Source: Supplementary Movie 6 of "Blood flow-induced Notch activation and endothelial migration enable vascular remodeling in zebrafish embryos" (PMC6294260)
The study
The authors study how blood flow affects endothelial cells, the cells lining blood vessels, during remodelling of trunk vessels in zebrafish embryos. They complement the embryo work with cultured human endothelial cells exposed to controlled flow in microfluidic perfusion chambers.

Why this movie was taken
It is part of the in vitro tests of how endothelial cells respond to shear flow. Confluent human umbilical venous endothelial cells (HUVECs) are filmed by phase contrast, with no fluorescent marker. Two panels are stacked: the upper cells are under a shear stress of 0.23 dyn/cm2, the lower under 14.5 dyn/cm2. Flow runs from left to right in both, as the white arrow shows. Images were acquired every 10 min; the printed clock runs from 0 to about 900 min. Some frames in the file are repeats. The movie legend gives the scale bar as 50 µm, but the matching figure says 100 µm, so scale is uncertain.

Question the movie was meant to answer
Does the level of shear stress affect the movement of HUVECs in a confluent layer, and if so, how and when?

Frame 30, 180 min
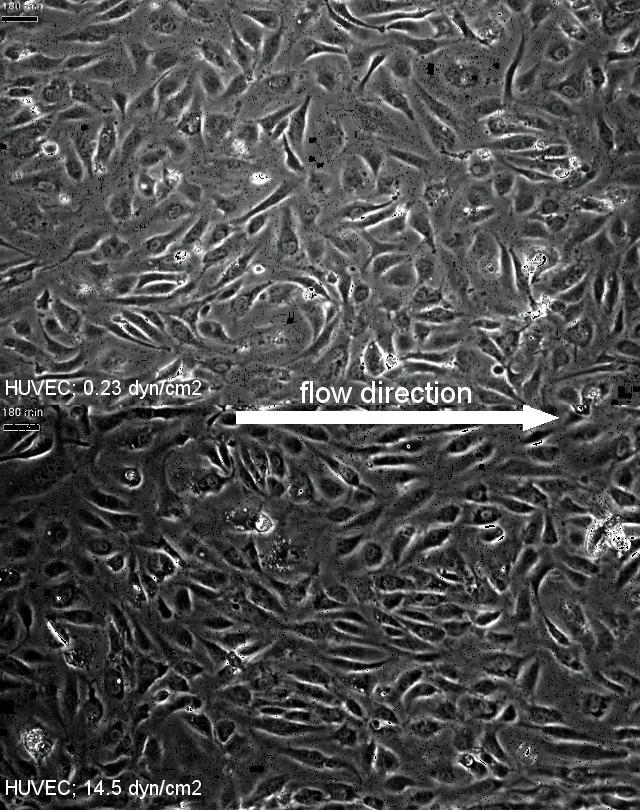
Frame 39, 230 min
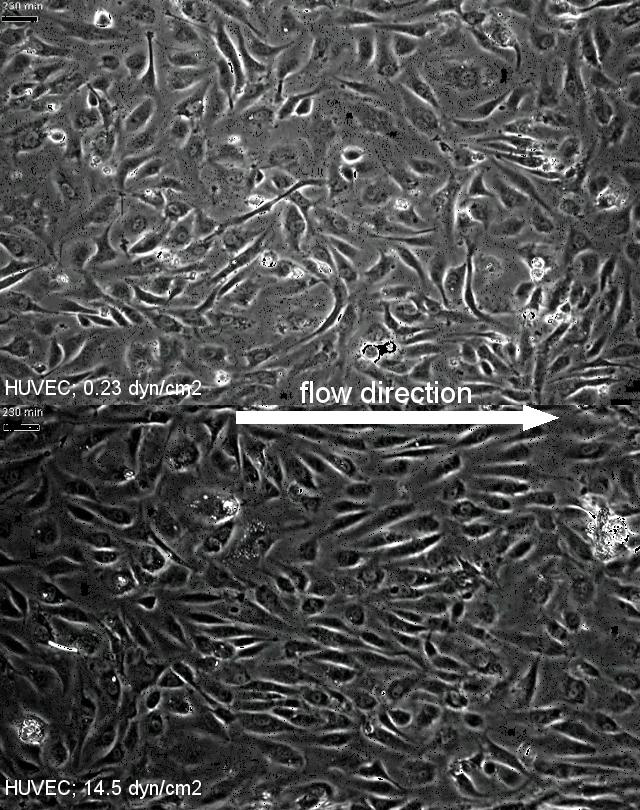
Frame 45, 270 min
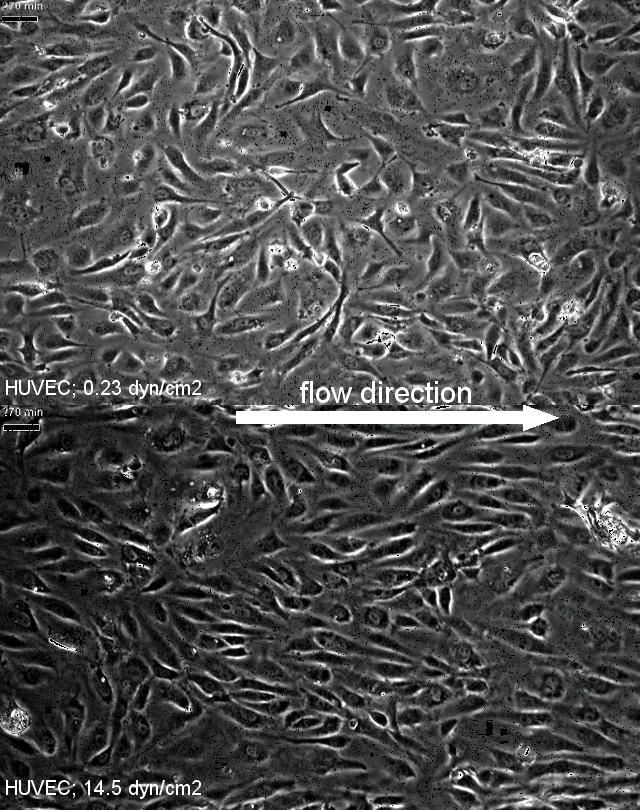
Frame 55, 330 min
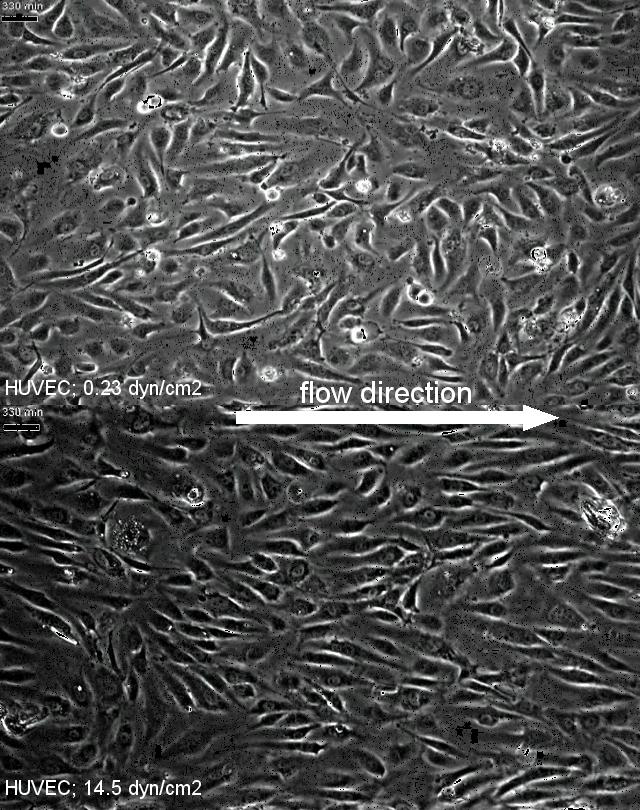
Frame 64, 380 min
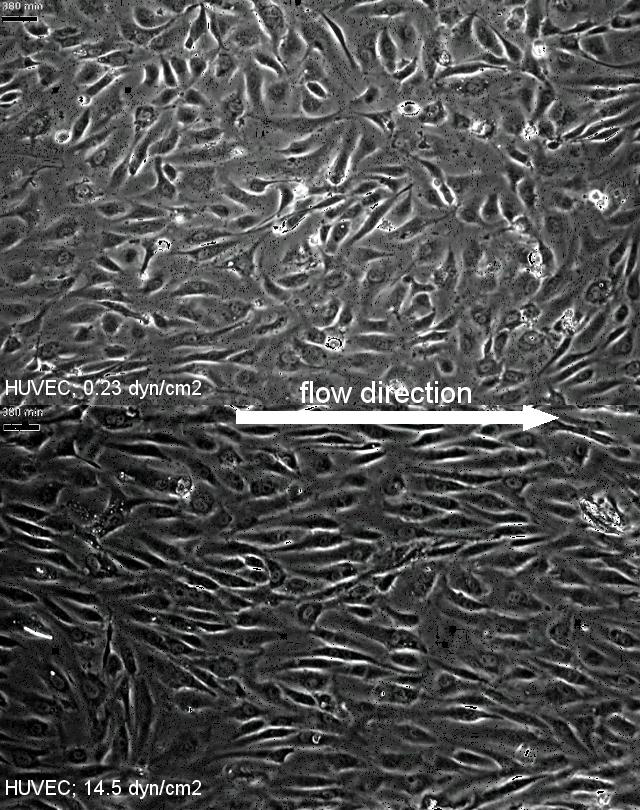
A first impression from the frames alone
The gradual upstream bias may be a sum of abrupt, unsynchronised switches by single cells. Seen: the bead-bearing position slips slightly downstream from about 70 to 280 min. It then reverses and travels upstream by roughly a cell length between about 280 and 380 min. The rod also slips or stalls until about 330 min, then joins the upstream movement by 380 min. Neighbouring granule-rich cells were already moving upstream at 130 to 180 min. Inference: the smooth rise of the sheet average between 2 and 5 h could hide all-or-none polarity switches at different times, or recruitment by neighbours already moving. A population curve alone cannot show this. The bead and rod are only proxies for the cells beneath them.

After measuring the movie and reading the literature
One cell reverses sharply; the rest stay unproven
Under strong flow one blood-vessel cell, marked by a bead, abruptly turned and moved against the current about 4.7 hours in, but 96 trackable positions in the same sheet did not behave as if every cell switched suddenly, and the tracking misses the fastest cells, so how common such switches are stays open.

Endothelial cells under strong flow come to crawl against it. The first reader asked whether the smooth rise of the average hides sudden, unsynchronised switches by single cells, and pointed to a cell carrying a bead and to a rod.

The bead cell is real. I followed it from 50 to 390 min after removing repeated frames. The bead stays on one cell body, slips downstream at about 6 px/h, and turns near 280 min to move upstream at about 30 px/h. A change within 20 min fits far better than one taking two hours. Fixed marks do not drift.

The rod is different. It stalls from 180 to 330 min, as reported, but had already travelled upstream before. A stop between two runs is not a one-time switch.

What can be said of the sheet is limited, and the limit comes first. My tracker lost the bead cell at its turn, followed only 25% of seeded positions through the window, and lost most patches given a synthetic 45 px/h reversal, though it kept as many at 30 px/h as with none. Fast switchers are therefore under-counted.

Within that limit, 96 surviving tracks were compared with simulated sheets. They resemble ramps, best with scattered onset, and their mean lies outside the range for a step in every track. Some measurements point the other way: 69% of tracks individually fit a step better, though simulated ramps give 61-68%; the bootstrap range touches the all-step range; the median speed change is larger than a shared ramp predicts; and 25-50% of stepping cells would fit. Abrupt upward breaks occurred in 3 of 117 tracks, a rate that hardly separates the models.

Movie 5, at half the shear, offers ten cells with a marked microtubule centre. Four turn upstream by 70 degrees or more, at different times, but none of the four is best fitted by an instantaneous turn. That supports variable timing more than abruptness. Recruitment by neighbours found no support: neighbouring velocities are as correlated before the response as during it.

The paper describes a gradual response and plots means only for these cultures. The nearest earlier work, PMC3798183, also reports gradual average polarity.

Verdict: one abrupt reversal seen in one cell; the rod half right; scattered timing plausible; universal switching not supported; a switching minority open. The cause of the slip and turn was not tested. Labelled nuclei and polarity markers in every cell would decide it.

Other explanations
1. Every cell switches all-or-none at its own time. For: the bead cell (1 of 1 followed by hand with a single clear turn). Against: a check, the rod, Movie 5 (0 of 4). Survivor loss weakens the rejection for fast switches. About 8%.
2. Mixture: a substantial minority switch abruptly, others ramp. For: bead; 25-50% steppers fit both noise pools; tracker bias hides fast switchers. Against: 3 of 117 tracks (2.6%) show an abrupt upward break, against 1.2% in simulated ramps and 3.2% in simulated all-step sheets; one of the 3 merely stops going downstream, -29 to -3 px/h. That rate hardly discriminates. About 27%.
3. Recruitment by neighbours already moving. Against: velocity correlation at 10-30 px is 0.49 in the first hour, before the response, and 0.3-0.4 later. Onset clustering within 40 px is 0.11, p = 0.07, and patches on one long cell could cause that. Onset correlates with x at -0.23. Not supported; small effects not excluded.
4. Bead or rod artefact (hopping, drift, repeats). Not seen for the bead; the rod overlaps several outlines and is a poor proxy. 
5. Chance pauses in persistent random motion. Fits the rod. Plateau windows show 0-1 of 76-85 abrupt upward breaks and 0 of bead size, but the same tracker bias applies, so this is not excluded for the bead. About 5% for the bead.

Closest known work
Nearest: PMC3798183 (passages read). Same group, microfluidic HUVECs, shear up to 14.5 dyn/cm2; average polarity rises gradually at a rate set by shear; nuclear drag downstream proposed. Differs: averages of polarity, not onset of migration cell by cell.
PMC4895482 (passages read): zebrafish aortic ECs take about 4.5 h to polarize, Golgi moving gradually, timed over many ECs. Differs: in vivo, no step-versus-ramp test.
PMC13731646 (passages read): endothelial monolayers migrate upstream under impinging flow with more coordination. Differs: shear gradients, other cell types, sheet-level measures.
PMC9165505 (passages read): 'bistability' there means two alignment directions, not an all-or-none upstream switch.
PMC9160721 (not opened, abstract only): agent model of cells polarised with and against flow.
Left as new: one hand-followed cell with a sharp, timed reversal under known shear, and a single-track step-versus-ramp comparison. Eight searches of the open part of PMC found no such analysis.

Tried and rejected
First bead follower left the bead after 140 min; replaced by measurement near positions read by eye. Fragmented rod detection of a check replaced in a check. Earlier reading that 3 or 4 Movie 5 cells turn within 40 min withdrawn: with 30-min means 3 of 10 show an upstream turn of 50 degrees or more and 1 of 10 an equal downstream turn, and wider ramps fit the turners better. The claim that the bead cell is an extreme among 117 tracks is withdrawn, since it is not among them. Bimodality of 1-h speeds (coefficient 0.20-0.36) dropped because noise is close to the step size. Multiplicative-noise ramps gave too little mid-rise variance, and with one noise pool the data (-0.028) fell just outside their range. Variance excess depends on the noise pool: suggestive only. Low-shear tracking too poor for a control. Speeds left in px/h because the scale is inconsistent. A check failed on syntax.

